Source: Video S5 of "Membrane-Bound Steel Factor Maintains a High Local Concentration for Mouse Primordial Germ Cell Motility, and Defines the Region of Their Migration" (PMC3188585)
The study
The authors ask what the membrane-bound and soluble forms of Steel factor, the ligand of the receptor c-kit, each do for primordial germ cells (PGCs), the precursors of the gametes. They film PGCs in cultured mouse embryos and slices. Steel-dickie (Steel d/d) mutants make only the soluble form.

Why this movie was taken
It is the treated half of a comparison with an untreated Steel d/d embryo (Video S4). An E7.5 Stella-GFP, Steel d/d embryo was cut sagittally and one half cultured with 200 ng/ml soluble recombinant mouse Steel factor, added just before filming. PGCs are green (GFP under the Stella promoter); the paper does not explain the diffuse green also visible. Single panel, confocal, green over a grey image of the tissue. The printed clock runs from 0.000 to 5.902 h over 60 frames, about 6 min apart (the methods say every 5 min for 6 h). Scale bar 100 µm. No embryonic regions are labelled in the frames.

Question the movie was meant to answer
Does adding soluble Steel factor alter how PGCs behave in an embryo lacking the membrane-bound form, and if so, how?

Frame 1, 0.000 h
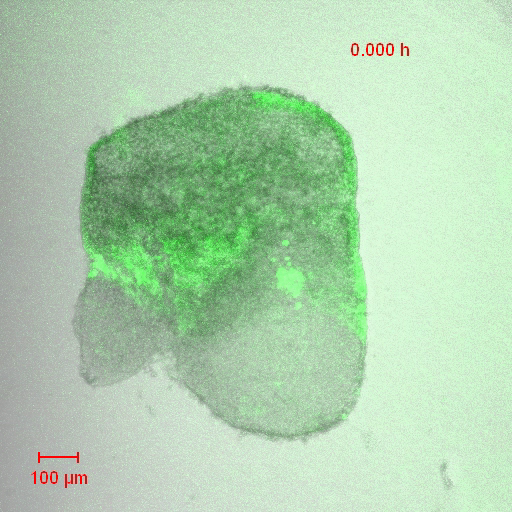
This is half of a gastrulation-stage mouse embryo, in which newly specified primordial germ cells (PGCs) are about to be tested for their response to a growth factor. From other work, BMP signals from extraembryonic tissue induce PGCs in the proximal posterior epiblast; around E7.5 they gather at the base of the allantois, then move into the endoderm that forms the hindgut. They carry c-kit, and neighbouring cells supply Steel factor, either tethered to their membranes, where it acts by contact, or released. This Steel d/d embryo makes only the released form, so extra soluble factor asks whether a higher dose can compensate for the missing tethered ligand, in motility, survival or both.

At the start, most strongly Stella-GFP-positive cells form one compact group about 70 µm across, too bright to count individually. A few rounded bodies of about cell size lie separate, mostly on one side and up to roughly 90 µm from the group's centre; they are probably single PGCs that have already left it or never joined. The group's position suggests the allantois base, though no region is labelled. The diffuse signal along the embryo's edge and in nearby tissue cannot be assigned to PGCs. One frame cannot show motility, and the factor has only just been added.

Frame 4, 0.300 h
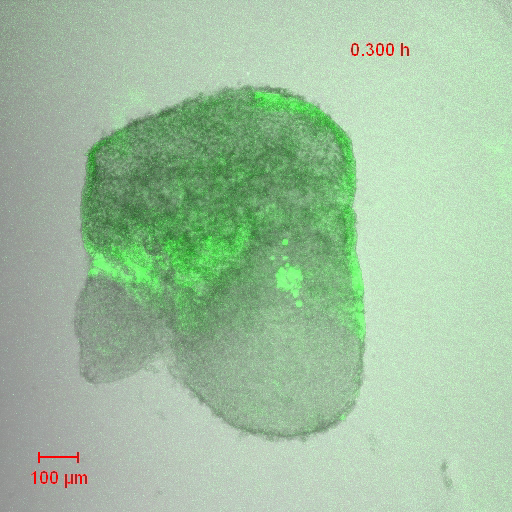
The PGCs are still almost entirely in one group 18 minutes into filming, and none has clearly moved yet. The group's outline has gone from nearly smooth to lobed, and on the side away from most of the scattered cells its tapered end now reads as a short tail of cell-sized bodies pointing toward the single PGC beyond it. Because haze and overall brightness fall over the same minutes while the group keeps its size and position, most of this is probably cells becoming easier to resolve; a few marginal PGCs may also be shifting against their neighbours.

The separate PGCs keep their arrangement, shifting only a few micrometres, about as much as the tissue itself, so they show no clear migration. In other work soluble Steel factor makes isolated PGCs extend protrusions and elongate [PMC3245308], so a cytoskeletal response is possible, but none can be read here. The changing outline cannot be tied to the factor; that needs the untreated embryo.

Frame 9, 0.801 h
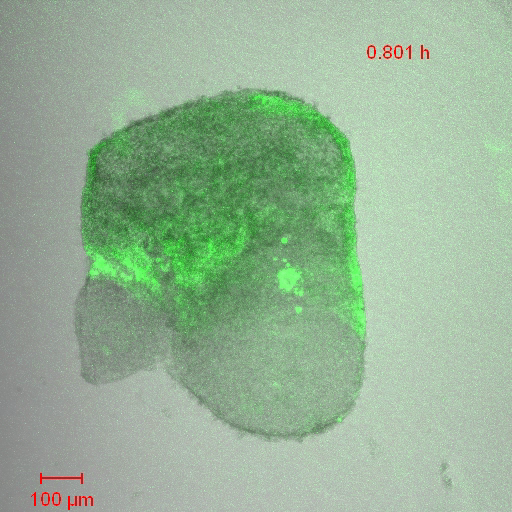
One PGC is now migrating while most of the group stays put. The single cell beyond the group's short tail moves steadily away from the group, by about 17 µm in 30 minutes (about 35 µm per hour), and briefly elongates on the way. The group's centre and the surrounding tissue shift much less, so tissue drift cannot explain this. The shape change and steady advance suggest active crawling; PGCs filmed at this stage in other embryos move with long, actin-rich protrusions on a mostly rounded body [PMC12998503], though such protrusions are too fine to see here.

The tail cells do not follow. They shift beside the group's margin, and the gap to the leading cell widens, so the tail was not the start of a stream leaving the group. The separate PGCs on the opposite side move only a few micrometres. Motility is therefore uneven among PGCs bathed in the same factor, perhaps because c-kit levels, adhesion or local surroundings differ. Whether the factor promotes this movement still needs the untreated embryo.

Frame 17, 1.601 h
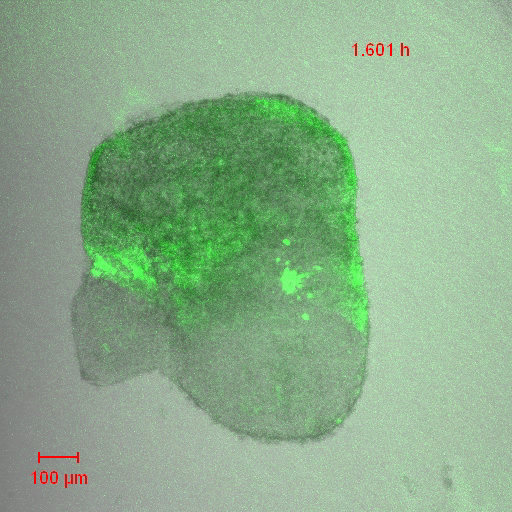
PGCs are now leaving the group in several places, mostly on the flank facing the nearer outer margin of the embryo. From about 1.1 h that flank breaks into short projections and cell-sized bodies, and the farthest now lies roughly 70 µm from the group's centre. Earlier only a faint, blurred body lay on that flank, about 50 µm out, so this PGC probably moved outward, though part of its sharper appearance may come from rising into focus. The tail has also broken up into separate bodies, one of them displaced toward the margin, so its cells were delayed rather than settled. Probably these PGCs are loosening contacts with their neighbours and crawling outward.

The leading single PGC keeps moving, about 20 µm relative to the group in 48 minutes, somewhat slower than before. The PGCs on the opposite side barely shift relative to the group. Soluble factor bathing the whole half-embryo should carry little directional information, so this one-sided exit probably reflects local tissue cues. It is at least consistent with PGCs entering outer endoderm, but that layer cannot be identified here.

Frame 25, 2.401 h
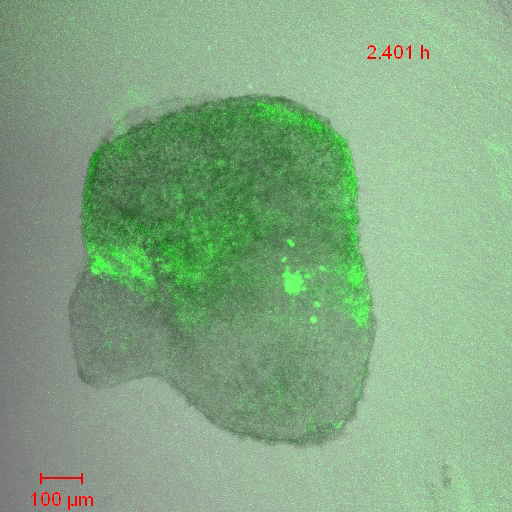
Outward migration has become selective: two PGCs beyond the former tail keep travelling, while the flank facing the outer margin largely stalls. The leading PGC moves another 15 µm or so relative to the group in 48 minutes, roughly its previous pace. A former tail cell now moves faster, about 20–25 µm, narrowing the gap between them and confirming that its delay was temporary. Their similar route suggests a shared permissive path or local cue, although a chance alignment of two cells cannot be excluded.

The farthest flank body gains only a few micrometres, and the main group stays compact, so the earlier loosening has not become general dispersal. On the opposite side, one small body moves back against the group, suggesting that separation can reverse, while the farthest PGC becomes elongated or two-lobed; this could be crawling, division or two overlapping cells. Soluble factor is thus compatible with motility here, but most PGCs probably remain held by adhesion or lack another cue.

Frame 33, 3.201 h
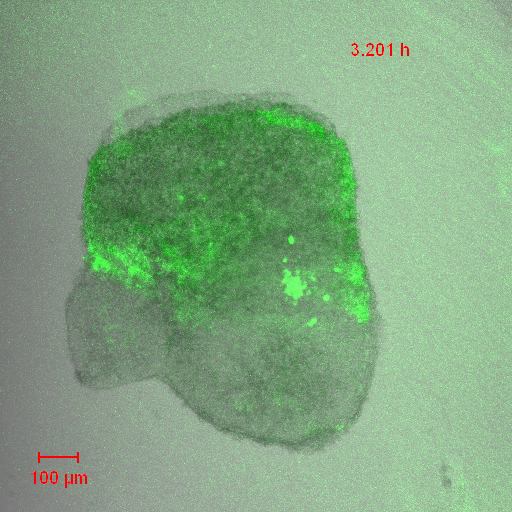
PGC migration has shifted toward the outer margin, and the shared path suggested earlier now looks unlikely. The former tail cell turns away from the leader and moves about 30–35 µm relative to the group, but it partly skirts the group and so gains little distance from it. The flank's apparent stall was temporary: its farthest PGC covers a similar distance and nears the diffuse signal along the margin. At roughly 40 µm per hour, both probably crawl actively, since nearby tissue moves much less.

The former leader almost stops and becomes elongated or two-lobed, perhaps while turning, dividing or overlapping another cell; no daughters separate. On the opposite side, the elongated PGC rounds up without yielding two bodies, which weakens the division reading there. The group's edge becomes more ragged, but its core holds. PGCs thus alternate between pausing and moving under continuous factor exposure, suggesting that local contacts or cues, rather than ligand supply alone, set when and where each one moves.

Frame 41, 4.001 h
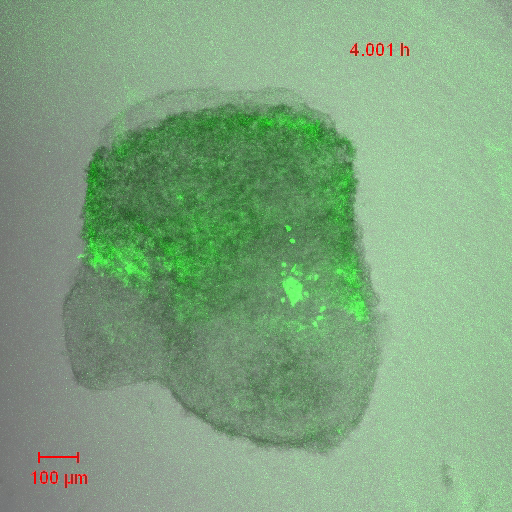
The far PGC, on the side opposite the former leader, resolves into two PGC-sized bodies, and only one travels on. From about 3.3 h it stretches along its line of travel, then separates at 3.6–3.7 h. One part stays near the starting position while the other moves away from the group, leaving their centres about 35 µm apart. This could be a division, or two PGCs in contact that part. The body was round just before stretching, as a mitotic cell would be, but had looked two-lobed before that, so neither reading is favoured.

The former leader also resolves, from about 3.5 h, into two PGC-sized bodies 15–20 µm apart, so the earlier elongation was a division or two cells in contact rather than a turn. The former tail cell reverses and moves about 30 µm (roughly 20 µm relative to the group) toward them rather than toward the outer margin, so migration is no longer mainly marginward.

The group's core remains compact, but its ragged edge gives way to several discrete bodies with clearer gaps, probably as edge cells loosen their contacts. PGCs thus remain motile after four hours with the factor, in divergent directions and without general dispersal.

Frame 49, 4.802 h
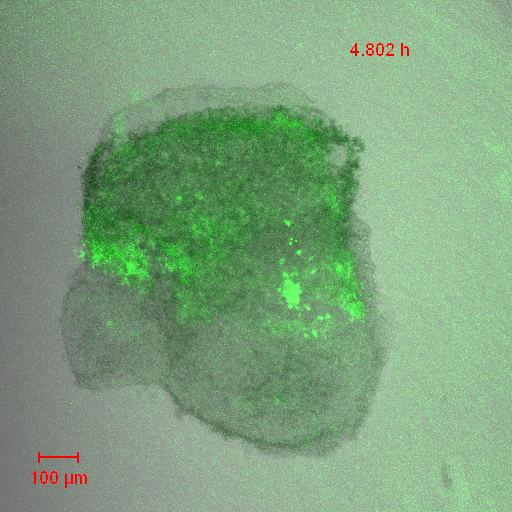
The PGCs keep exploring, but at least one may now be dying. Between about 4.1 and 4.4 h, a cell at the group's edge stretches out, then heads toward the far pair, covering roughly 40 µm (about 50 µm per hour) while nearby tissue shifts much less.

In that pair, the body left near its starting position barely moves; from about 4.3 h it becomes lobed and by 4.7 h lies in two or three pieces smaller than a PGC, while its partner moves another 15 µm away from the group. Apoptotic fragmentation is the likeliest reading, though shed cytoplasm or loss of focus is possible. c-kit signalling supports PGC survival in other work, so the soluble factor may not protect every cell. A daughter dying soon after division and a failing neighbour left behind would look alike here.

On the former leader's side, the former tail cell meets one of the leader's two bodies at about 4.1 h, and two bodies part again by 4.6 h; the leader's other body moves about 20 µm farther out, and one more PGC detaches from the group's edge. All these bodies remain whole. The core stays compact. A clear gap opens in the tissue at the distant outer margin, probably reflecting deformation of the cut tissue in culture.

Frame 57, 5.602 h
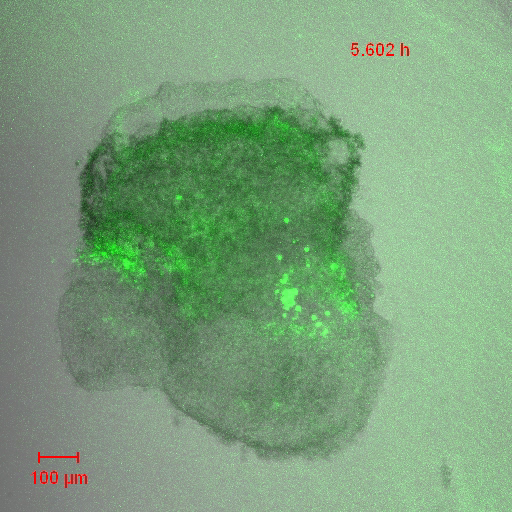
PGCs keep migrating without dispersing their group, and the suspected death now looks more convincing. The small fragments in the far pair shrink and fade to one or two specks, losing about half or more of their Stella-GFP signal while the intact partner and a nearby PGC keep theirs, as expected of an apoptotic cell being broken down or engulfed; a local focus shift is still possible. The partner itself barely advances and rounds up by about 5.2 h, so it has probably paused; it remains a single body.

The cell that had been heading toward that pair turns toward the outer margin and covers about 20 µm, while the diffuse signal along the margin shifts inward, against it. On the former leader's side, the PGC that recently detached moves steadily outward by nearly 30 µm (about 35 µm per hour), and the two PGCs that had touched draw apart, from about 20 to 35 µm. The group's edge sheds more distinct bodies and forms a lobe, but the core persists. Diffuse speckle also strengthens beyond the group on the former leader's side, so not every faint body there need be a PGC.

Late in treatment, motility and probable death therefore coexist: soluble factor is compatible with crawling but does not ensure directed exit or every cell's survival.

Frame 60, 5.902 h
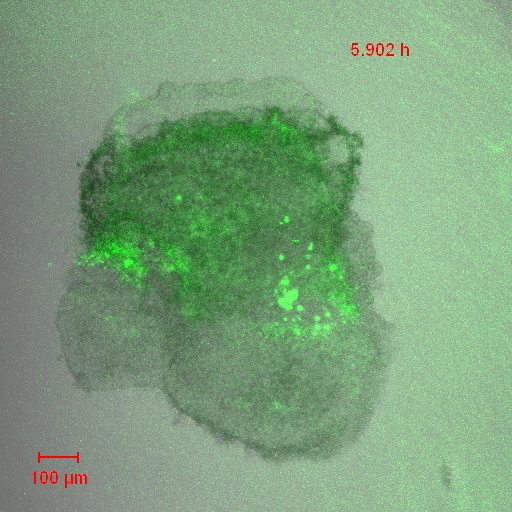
The PGCs end the recording still motile, but the surviving member of the far pair may now be in trouble. After staying round for some time, it turns irregular by about 5.8 h, and at 5.9 h, in the last frame only, a small piece lies beside it. This could be early apoptotic fragmentation, like its partner's, or blebbing or a new protrusion, so the earlier reading of a simple pause is less safe; its overall signal has not dropped. The partner's remnant persists as a thin sliver, which fits debris rather than a recovering cell.

The cell that turned toward the outer margin elongates and advances roughly 12 µm in 18 minutes (about 40 µm per hour), while its neighbours shift only a few micrometres, consistent with active crawling. The bodies derived from the former leader and its companions remain intact and separate. The group's core changes outline but holds together.

Over nearly six hours with soluble factor, individual PGCs crawl actively yet leave unevenly, and some probably die. Whether the factor increases motility or survival can be judged only against the untreated embryo.

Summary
PGCs in this half-embryo leave a cohesive group one at a time, probably through actin-driven crawling once contacts loosen; PGCs at this stage use actin-rich protrusions in other work [PMC12998503], and soluble Steel factor makes isolated PGCs extend protrusions and elongate [PMC3245308]. At 0 h most form one group about 70 µm across, with a few separate cells. One cell crawls away by 0.8 h, and the flank facing the outer margin sheds cells from about 1.1 h. By 3.2 h several lie well clear and one nears the margin; cells pause, turn and diverge at up to 40–50 µm per hour. By 4.0 h both the early leader and the far PGC on the opposite side have resolved into two bodies, and one of the far pair then breaks up. By 5.9 h distinct bodies have more than doubled, to about a dozen, and a lobed core persists.

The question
The movie answers the question when set beside its controls. PGCs lacking membrane-bound Steel factor crawl when soluble factor is supplied: at 0.8, 3.2 and 5.9 h they lie progressively farther from the group, having moved more than nearby tissue. In the untreated Steel d/d embryo (Video S4) cells shuffle within the group, which ends as a more solid mass with almost no separate cells around it; the group in a further Steel d/d embryo (Video S3) also stays compact. In the wild type (Video S1) PGCs are scattered from the start and spread. Added soluble factor therefore probably increases motility and exit from the group, but without a common direction or the wild-type dispersal. This rests on single embryos that differ at the start, with no filming before addition. Protection from death looks incomplete (4.8 and 5.6 h), and survival was not compared. More pairs, ideally the two halves of one embryo tracked relative to tissue, would settle this.

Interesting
PGCs in the same bath behave differently: some move, pause and turn while core cells stay together (0.8–5.9 h). Since the untreated group compacts, soluble factor may tip a balance between adhesion and crawling that only edge cells pass. The differences are clear, the cause is not; E-cadherin and c-kit imaging, or blocking adhesion, would test it.

Two single bodies each become two. The early leader's two halves, separate from about 3.5 h, remain intact; the far PGC separates at 3.6–3.7 h, and one half breaks up from about 4.3 h and dwindles to a sliver. Each could be a division or touching cells parting. Death of that one body is moderately likely, division uncertain. A live caspase reporter with a nuclear marker and faster sampling would separate these.

A pale outer layer lifts from the tissue from about 2 h and extends farther by 5.9 h, while the diffusely fluorescent margin beside the PGCs shifts inward. The untreated embryo also raises a pale layer, so this is probably not caused by the factor. Endoderm or membrane may be detaching, which could alter PGC paths. The separation is clear, its identity a guess; endoderm reporters and uncut embryos would test it.

